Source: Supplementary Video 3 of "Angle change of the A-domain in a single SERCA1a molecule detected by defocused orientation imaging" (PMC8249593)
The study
The authors use single-molecule fluorescence to study the actuator (A) domain of the calcium pump SERCA1a. Rabbit SERCA1a made in COS-1 cells carries one dye, ReAsH, fixed on the A-domain. Each pump sits in a lipid nanodisc held on Ni-NTA glass; no cells are filmed. The objective is set about 640 nm off focus, so the shape of the blurred spot depends on the dye's direction in 3D: zenith angle θ (from the optical axis) and azimuth φ.

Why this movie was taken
It is the fastest recording, 45 ms per frame, for about 4 s, of a single molecule with 100 µM ATP and 100 µM Ca2+. Upper left ("Experiment"): defocused fluorescence image. Upper right ("Reconstructed"): pattern computed from the estimated angles; in the paper, frames where fitting failed or gave wrong values were eliminated. Bottom: estimated θ against φ, ticks 50° apart, colour showing time; angles are relative. The printed clock runs from 00:00 to 00:04. No length scale is given.

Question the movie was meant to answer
Does the dye's orientation change over time under these conditions, and if so, how?

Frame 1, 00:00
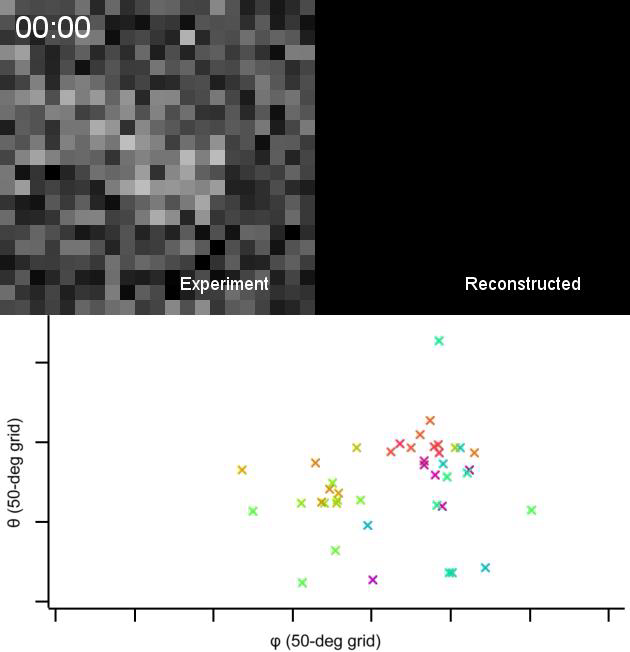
The system is one SERCA1a pump in a nanodisc, with a ReAsH dye reporting the tilt of its A-domain. From other work, the pump binds two cytosolic Ca2+, ATP phosphorylates an aspartate in the P-domain, and the A-domain then turns by about 90°, roughly parallel to the membrane, during the E1P-to-E2P transition (PMC8501872). That swing helps open the lumenal gate and brings the A-domain's TGES loop to the phosphate for hydrolysis, after which the domain resets. With ATP and Ca2+ both supplied, the pump should be able to cycle. The nanodisc has no sealed lumen, so no gradient builds up to stall it. The experiment asks whether the dye, and so the A-domain, turns at 45 ms resolution.

At this moment the dye is clearly emitting, but its orientation is unresolved. Summed over the ragged patch its light stands well above background, yet single pixels are too noisy to show a crisp pattern, and the reconstruction is blank, so no accepted angle is shown. The plot already holds many estimates, probably the whole record. They form two loose groups, about 65° apart in φ and 25° in θ, plus scattered outliers. Points close in time often sit together, which hints at more than one preferred A-domain orientation, but photon noise or fitting errors could explain much of the scatter.

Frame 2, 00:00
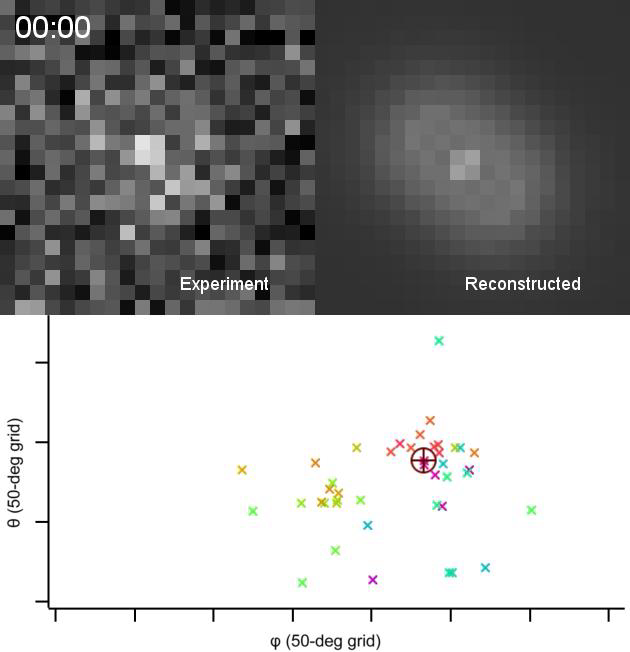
The pump's A-domain now has its first accepted orientation. The dye sits within the higher-φ, higher-θ group, so if the dye follows the domain, the record starts in one of the two candidate orientations. The raw spot is still noisy, but its brightest pixels lie along the same diagonal as the elongated reconstruction. That shape fits a dye tilted away from the optical axis, since one pointing along it would give a round pattern.

This is not yet evidence of a turn, because the previous frame gave no angle to compare with. Nor can the angle identify the enzyme state: E1-like and E2-like states cannot be told apart from relative angles alone, and each 45 ms exposure averages any faster wobble.

The marked point falls at one end of the time code. If time runs onward from it, the plotted estimates stay near this group, then scatter widely, gather at lower φ, and finally sit compactly at higher φ. A reversible A-domain swing could look like this, but each exposure must support it.

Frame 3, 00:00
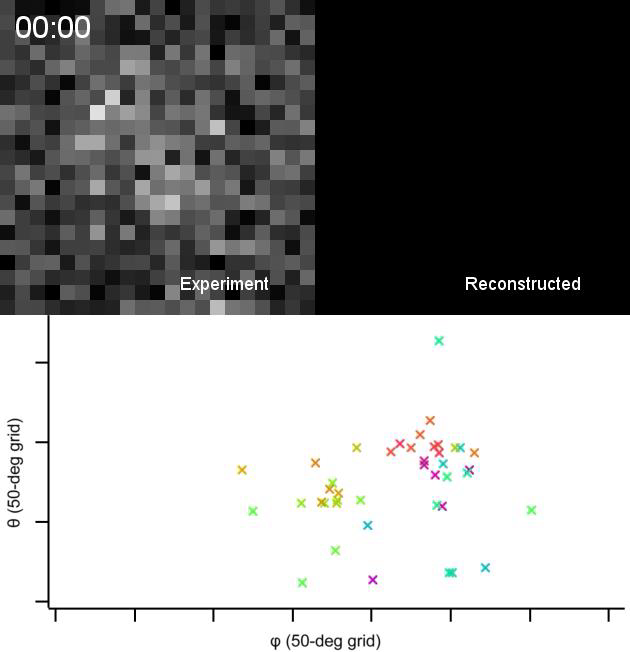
The A-domain's orientation is unknown for this exposure, so no turn or hold can be claimed from an angle. The dye has not gone dark, or even dimmed: its total light matches the exposure before, and the broken signal is still spread along the same diagonal. No angle is marked, so a failed or rejected fit is likelier than a shortage of photons. A domain that swung during the exposure could also blur the pattern, but the spot resembles the higher-φ pattern and nothing favours a swing.

The gap matters for reading the pump's kinetics. About 40 estimates are plotted, against roughly 90 exposures in 4 s, so if the plot is the whole record, about half the time points are missing and brief visits to another orientation could go unseen. Marks with the earliest time code mostly spread over about 30° in each angle, with one far outlier. A single displaced point is therefore weak evidence of an A-domain swing; several consecutive estimates in the other group would be stronger.

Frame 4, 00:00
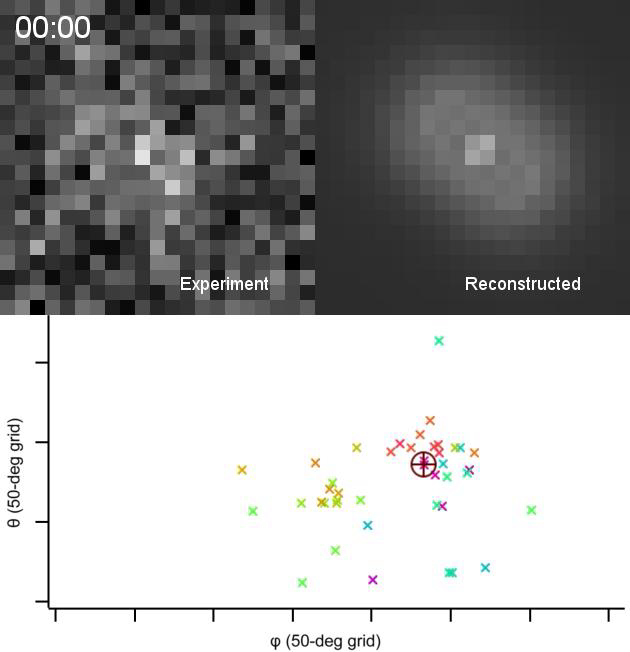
The pump's A-domain is again measurable and shows no swing: its dye has an accepted direction in the higher-φ, higher-θ group, where the record began. The reconstruction is elongated along the same diagonal, and the noisy raw spot has its brightest pixels near the centre and along that line. The marked estimate almost coincides with the first one, so any difference between them is well inside the 30° scatter. The unfitted exposure just before was as bright as this one and similar in shape, so it was probably a lost fit within one continued pose.

The simplest reading is that the A-domain is dwelling in one orientation, probably while the pump waits for a slower step such as ligand binding or a conformational change. Still, bulk SERCA can turn over several times per second (about 4 µmol ATP per minute per mg, PMC8203291), so a brief swing and return within unmeasured exposures cannot be excluded. Which step is being held, E1-like or E2-like, remains unknown.

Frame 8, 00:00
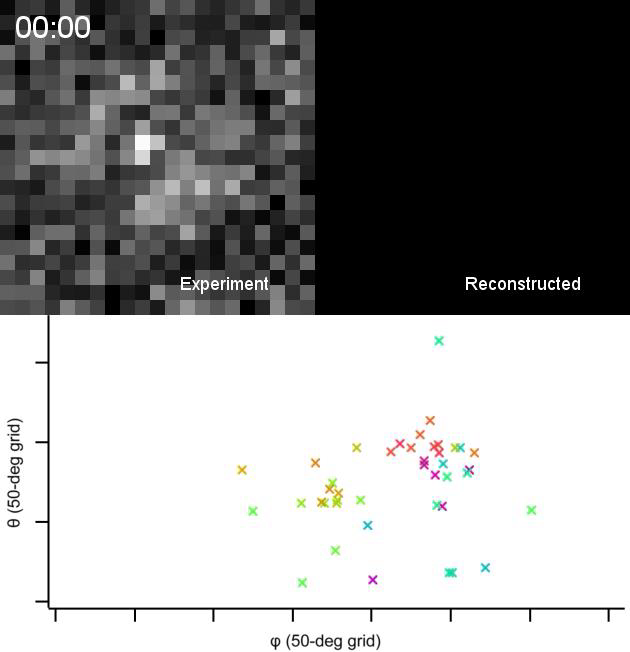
The pump's A-domain shows no lasting swing. Over four consecutive measured exposures, about 0.2 s, its dye stays in the higher-φ group. The zenith angle dips by about 20° for one exposure, when the reconstruction becomes lopsided, then recovers while φ drifts upward. In all, the angles span only about 25–30°, no more than the early scatter, and never head for the lower-φ group.

Fitting error is the likeliest source of the dip, because the raw spot there resembles the usual elongated pattern more than its own lopsided reconstruction. Real wobble is still possible for the smaller changes: in crystal structures of Ca2+-bound E1, the A-domain sits apart from the N-domain, held by flexible linkers. Rocking of the nanodisc on its tether would look the same. A dwell between larger steps remains the simplest reading.

The angle is now missing again, yet the dye is clearly emitting, with a bright centre and lobes on either side along the original diagonal. A failed or rejected fit is likelier than darkness or a turn.

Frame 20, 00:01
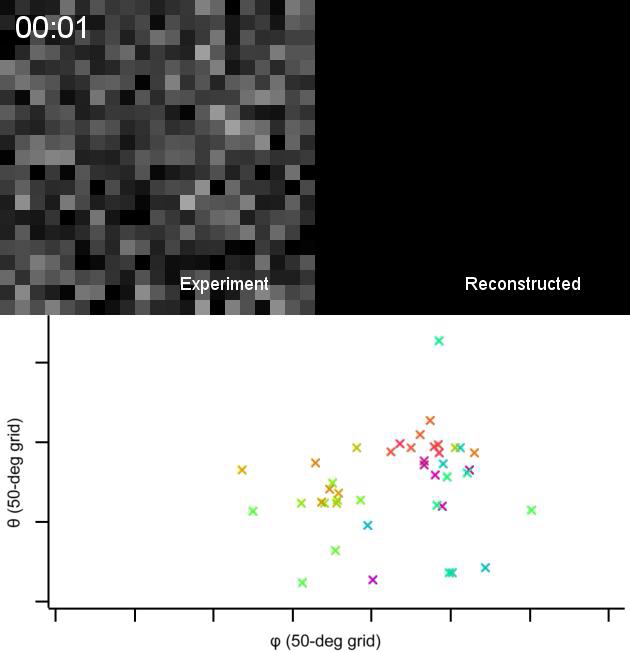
The pump's A-domain drops out of view because its dye has stopped giving a detectable signal. First comes one more accepted angle, from the brightest exposure so far: it lies about 60° lower in φ and 70° lower in θ, with a ring-like reconstruction for a dye nearer the optical axis. The raw spot shows no ring, only the bright centre and lobes of the usual pattern, so a misfit is much likelier than a sudden A-domain excursion. The next exposure has about half the light, as if the dye switched off partway through it, and then only background remains, with no accepted angle for about half a second.

A reversible dark state of ReAsH is the likeliest cause. The later time codes argue against permanent bleaching, if all the plotted estimates come from this molecule. Tilt of the dye toward the optical axis would be a poor explanation, because the one near-axial angle came with the most light.

Nothing suggests the pump itself has paused. With ATP and Ca2+ present it could have swung its A-domain and reset unseen, so the next angle cannot simply be joined to the last. Unlike the brief earlier gaps, this one is long enough to hide a whole dwell.

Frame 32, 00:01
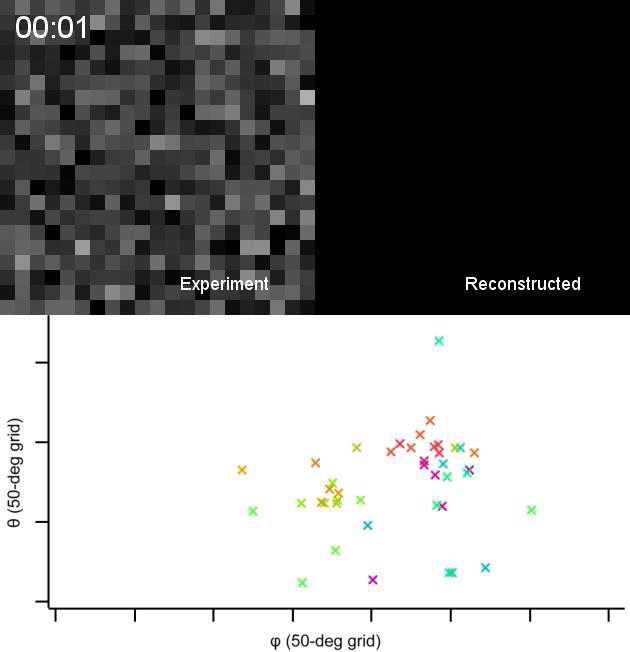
The pump's A-domain stays hidden because its ReAsH dye remains dark for roughly another half second, making about one second in all. The isolated bright pixels change place from exposure to exposure and never build a central spot or lobes, so they are background noise.

This length favours a long-lived, reversible dark form of the dye: triplet states typically last only microseconds to milliseconds. It weakens the idea that the A-domain merely tilted the dye toward the optical axis, since that would have to persist without one recognisable pattern. The dark form itself is a guess.

At the several turnovers per second reported for bulk SERCA, this gap could hide more than one full cycle, not just a dwell. The A-domain may have stayed in the higher-φ pose, or left and returned unseen.

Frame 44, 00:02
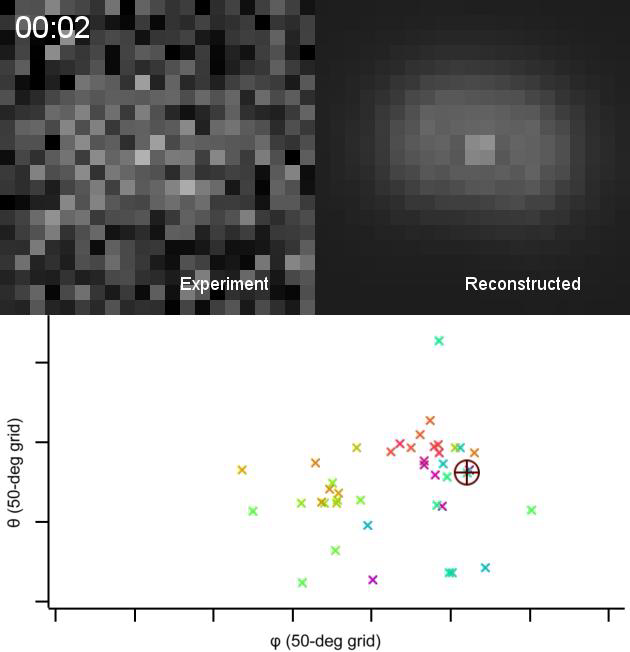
The pump's dye is emitting again after about 1.2 s of background, so the dark state was reversible, and its A-domain mostly reads as the same broad orientation as before. Three of the seven accepted angles lie in the higher-φ group. The pump may have held this pose throughout, or cycled unseen and returned; the gap cannot tell these apart.

The first angle after the gap is different, about 45–50° lower in φ and 40° lower in θ than the group. Its raw spot has an arc to one side, as the crescent-shaped reconstruction does, and does not look like the group's usual pattern. It may be a brief glimpse of the A-domain turned toward lower φ, but one exposure cannot show this.

Three further angles fall about 65° lower in θ at similar φ, with ring-like reconstructions for a dye near the optical axis. They alternate with group angles, and their raw spots resemble the elongated pattern more than a ring, so misfits are likelier than repeated A-domain excursions. One of the two brightest exposures gives no angle at all, so fitting, not only photon number, limits this record.

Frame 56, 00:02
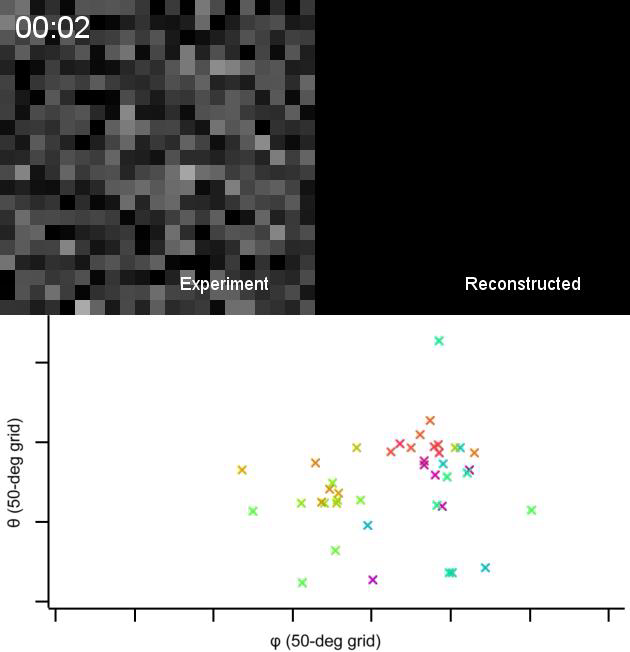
The pump's A-domain shows no swing while its dye is well lit, but a turn may have followed in the next fade. At first three accepted angles keep the earlier φ. One is near-axial from the opposite end of the θ range, one is a lopsided dip like the early one, and the third lies within the higher-φ group. The raw spots of the first two match the usual elongated pattern better than their own reconstructions, so the pump was probably still in its first pose.

The dye then drops to background for five exposures, about 0.2 s, probably another short dark state.

Dim light returns for three exposures with three scattered angles, first higher in φ and then, twice, 90–120° lower in φ than the group. The signal is a third or less of its best, and none of the three agree, so no angle can be trusted alone. Still, the last two raw spots suit the lower-φ pattern better than the higher-φ one. The A-domain may therefore have turned while the dye was dark, or a weak signal may mislead the fit. The final exposure is at background and settles nothing.

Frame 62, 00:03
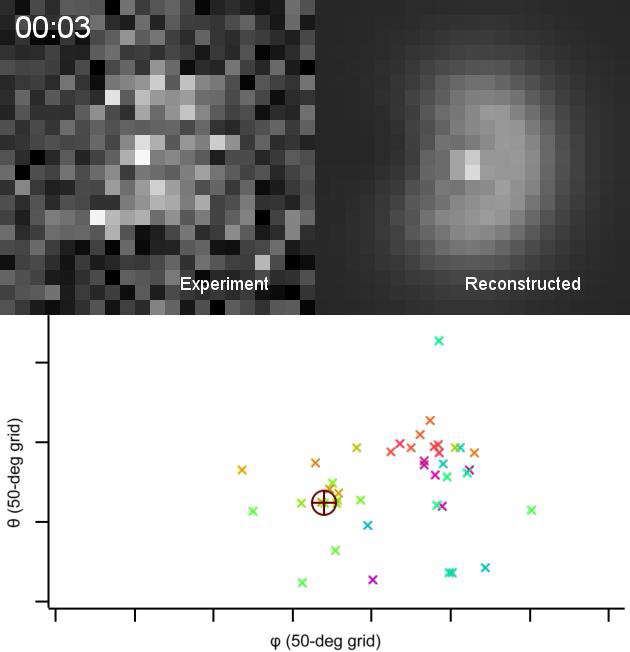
The pump's A-domain now appears to occupy a second orientation, the first credible sign of a large turn in this record. Four accepted angles in under 0.3 s all fall at the lower φ. The first lies about 30° too low in θ and comes from a dim exposure, but the next three agree within about 25° in φ and 15° in θ. The last is the strongest: bright signal forms a centre with an upright arc to one side, and the reconstruction broadly matches it.

The turn itself went unseen. It fell between the last higher-φ angle and the dim lower-φ ones, a stretch that was mostly dark, so neither its speed nor its path is known.

A φ change of about 70° with a θ change near 15° suits a swing largely parallel to the membrane, as crystal structures show for E1P to E2P, if the disc lies flat. The turn is smaller than the roughly 90° in those structures (PMC8501872), as expected if the dye is not perpendicular to the rotation axis. Nanodisc rotation remains possible, and neither pose can yet be named. A return would favour reversible A-domain motion.

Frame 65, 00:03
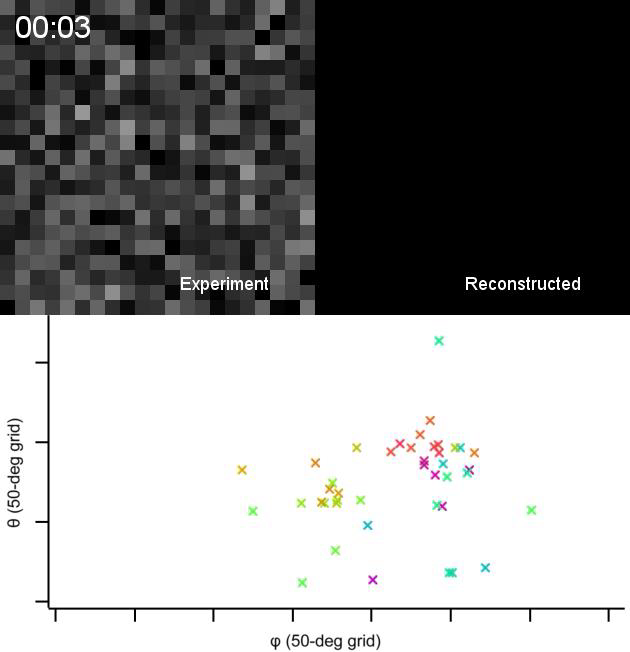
The pump's A-domain is dwelling in its second orientation, which strengthens the case that the large turn was real. Its dye gives two more accepted directions in the lower-φ group, making six there over recent exposures. The last three consecutive ones agree within about 2–3° in θ and 25° in φ; φ dips and then rebounds, so this is wobble or fitting error, not a drift back. In the clearer exposures the raw signal also shows an off-centre bright spot with a partial arc on the side the reconstruction predicts.

Holding one direction for several exposures argues against a freely tumbling nanodisc, though a disc that turned once and stuck would look the same. The pump is probably waiting here for a slower step of its cycle; which one is unknown.

The dye dims over these exposures and then drops to background, probably another reversible dark state. The pump may still swing unseen.

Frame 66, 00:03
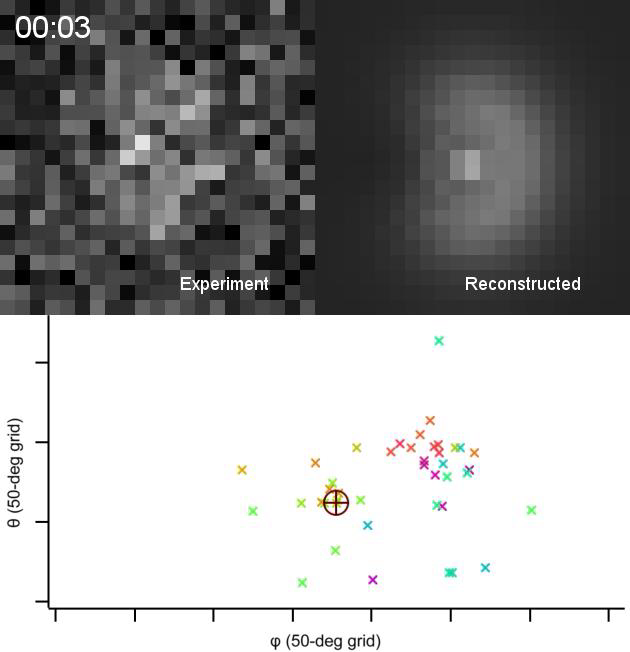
The pump's A-domain is still in its second orientation when its dye lights up again, so the last drop to background was a brief, reversible dark state lasting about one exposure, not bleaching. The new accepted direction falls in the middle of the compact lower-φ group, within a few degrees of other estimates there. The raw signal is about as strong as in the earlier part of this dwell, a bright centre with broken patches on the side where the reconstruction puts its crescent, and it matches that pattern clearly better than the higher-φ one.

Finding the same pose on both sides of a dark spell makes a chance misfit less likely and favours a preferred A-domain position. The simplest reading is one continued dwell, probably before a slow step of the cycle. A swing away and back during darkness would leave the same record, and a nanodisc that turned and stuck is still not excluded. Only a return to the higher-φ group would argue against that.

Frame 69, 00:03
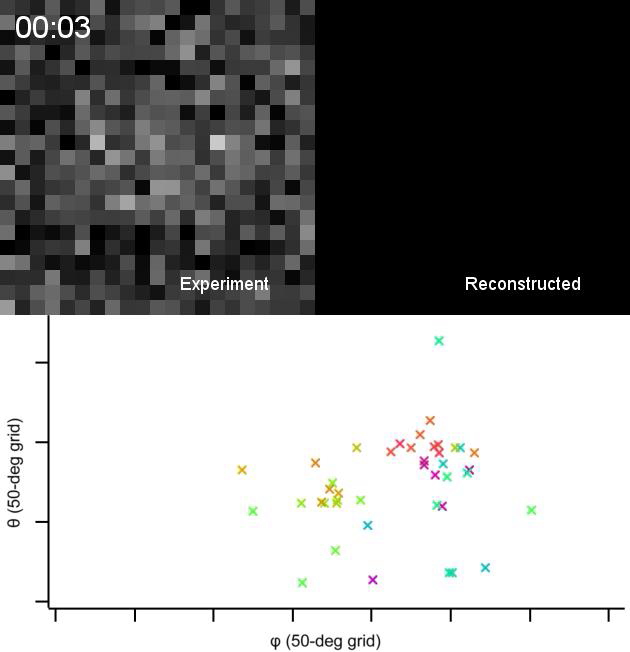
The pump's A-domain appears to have swung back briefly toward its first orientation. Within one exposure, with no dark gap, the dye's estimate jumps about 75° in φ and 35° in θ into the higher-φ group, and the reconstruction regains its broad, elongated form. The raw signal is bright and its lobes match the higher-φ pattern better than the lower-φ one by more than noise should produce. The bright centre stays put, as expected, because it marks where the pump is held and is common to both patterns.

In the next exposure, with less than half the light, φ falls back by about 60° while θ stays high, matching neither group well. Its raw spot still leans toward the higher-φ pattern, so that φ is more likely a noisy fit than an intermediate pose. The dye then dims further, to a faint but real haze with no angle.

The excursion therefore rests on one good exposure and weaker support from the next two, about 0.1 s. If real, the A-domain can reverse quickly, perhaps without completing a cycle, which weighs against a stuck nanodisc. My earlier test was too loose: a convincing return needs several consecutive exposures.

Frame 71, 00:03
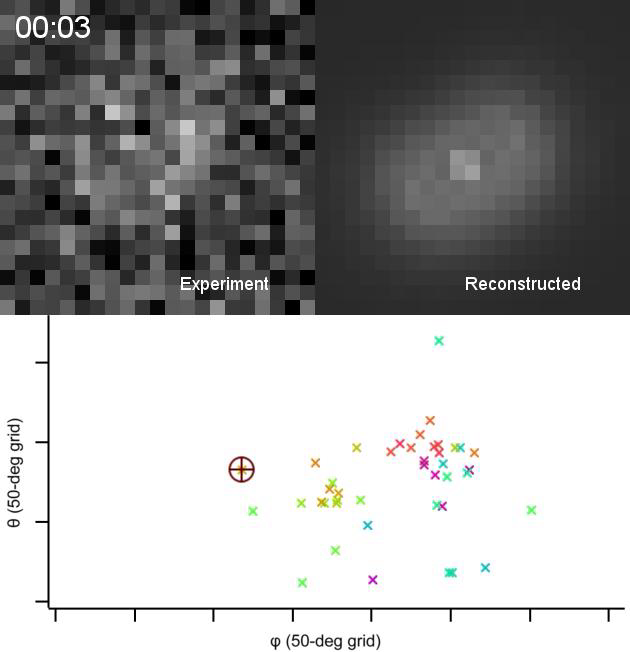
The pump's dye is emitting again after a single exposure at background, so this was another brief dark state and not bleaching. The A-domain's new direction is an isolated one. It lies about 55° lower in φ and 15–20° higher in θ than the middle of the second group, and about 70° in φ from the last accepted angle, further from the first orientation. It therefore does not extend the recent excursion toward that pose.

The light is moderate, spread as a broken streak and scattered patches, while the reconstruction shows an elongated diagonal pattern with a bright centre that the raw spot lacks. The spot fits neither of the two earlier patterns well, and its own reconstruction only slightly better. A brief third A-domain pose is possible. So is a turn between the two known poses during the exposure, which would blend their patterns and send the fit astray, or a simple misfit. A brief rotation of the nanodisc would look similar, and one exposure cannot choose between them.

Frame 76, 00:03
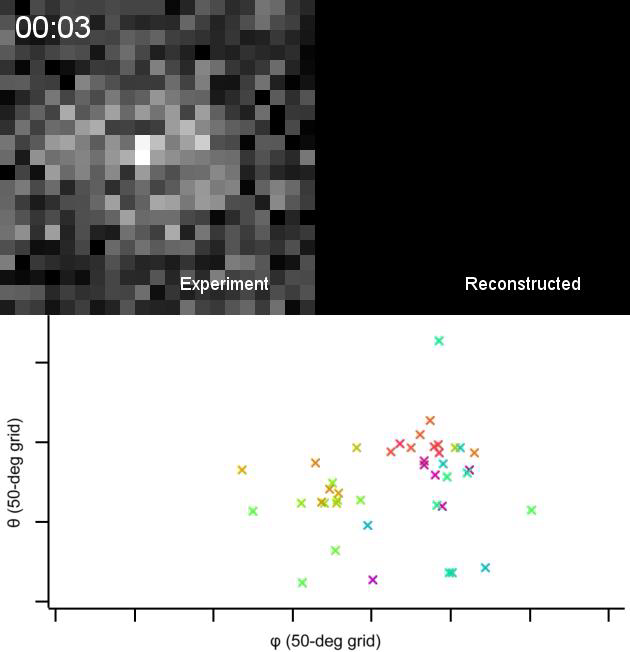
The pump's A-domain is back in its second orientation, so the isolated direction just before was fleeting, if it was real at all. Over four consecutive exposures, about 0.2 s, its dye stays within about 15° in φ. The first three also agree within 8° in θ, and the raw spot is clearer, an off-centre bright point with an upright arc on the side the fit predicts. This is one of the best-supported dwells so far.

In the fourth, θ rises by about 15–20° and the reconstruction becomes more symmetric, a change no larger than earlier wobble; the raw spot still matches the second pose. Then the angle is lost while the dye still emits strongly: the upright pattern gives way to a broad one, with signal on both sides of a bright centre. This unfitted pattern matches the first orientation's rather than the second's, so the A-domain has probably already swung back within about one exposure, and the fit simply failed. Too few photons is an unlikely cause. No angle is accepted here, so the swing still needs one.

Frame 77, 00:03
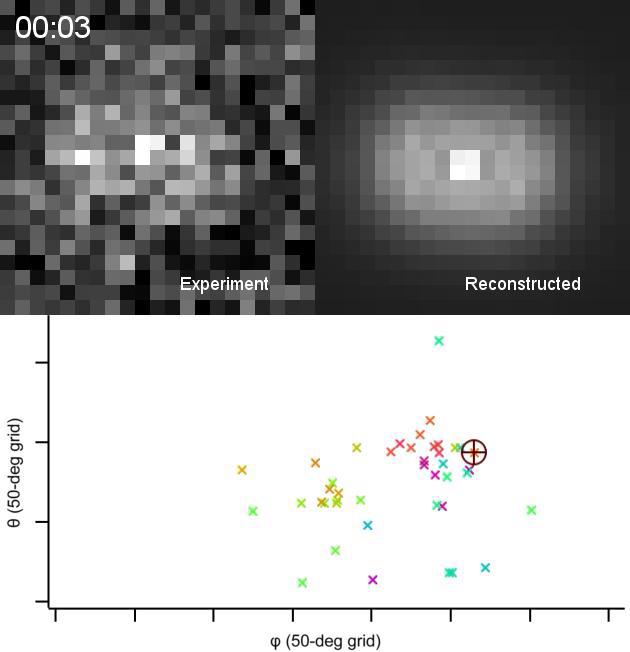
The pump's A-domain has swung back toward its first orientation, this time with the dye lit before and after. The new direction lies about 100° higher in φ than the last accepted one, with under 10° difference in θ, at the high-φ edge of the first group. This is the brightest exposure of the record, and the raw signal supports the angle: a bright centre with broad signal on both sides, closely matching the symmetric, sideways-elongated reconstruction.

The same pattern filled the preceding unfitted exposure, so the turn was complete by then. The switch from the upright pattern is fast, within about one or two exposures, after a much longer dwell.

A turn mostly in φ suits an A-domain swing roughly parallel to the membrane and weakens the stuck-nanodisc reading, though a disc rotating back remains possible. This is one accepted angle; further ones must confirm it.

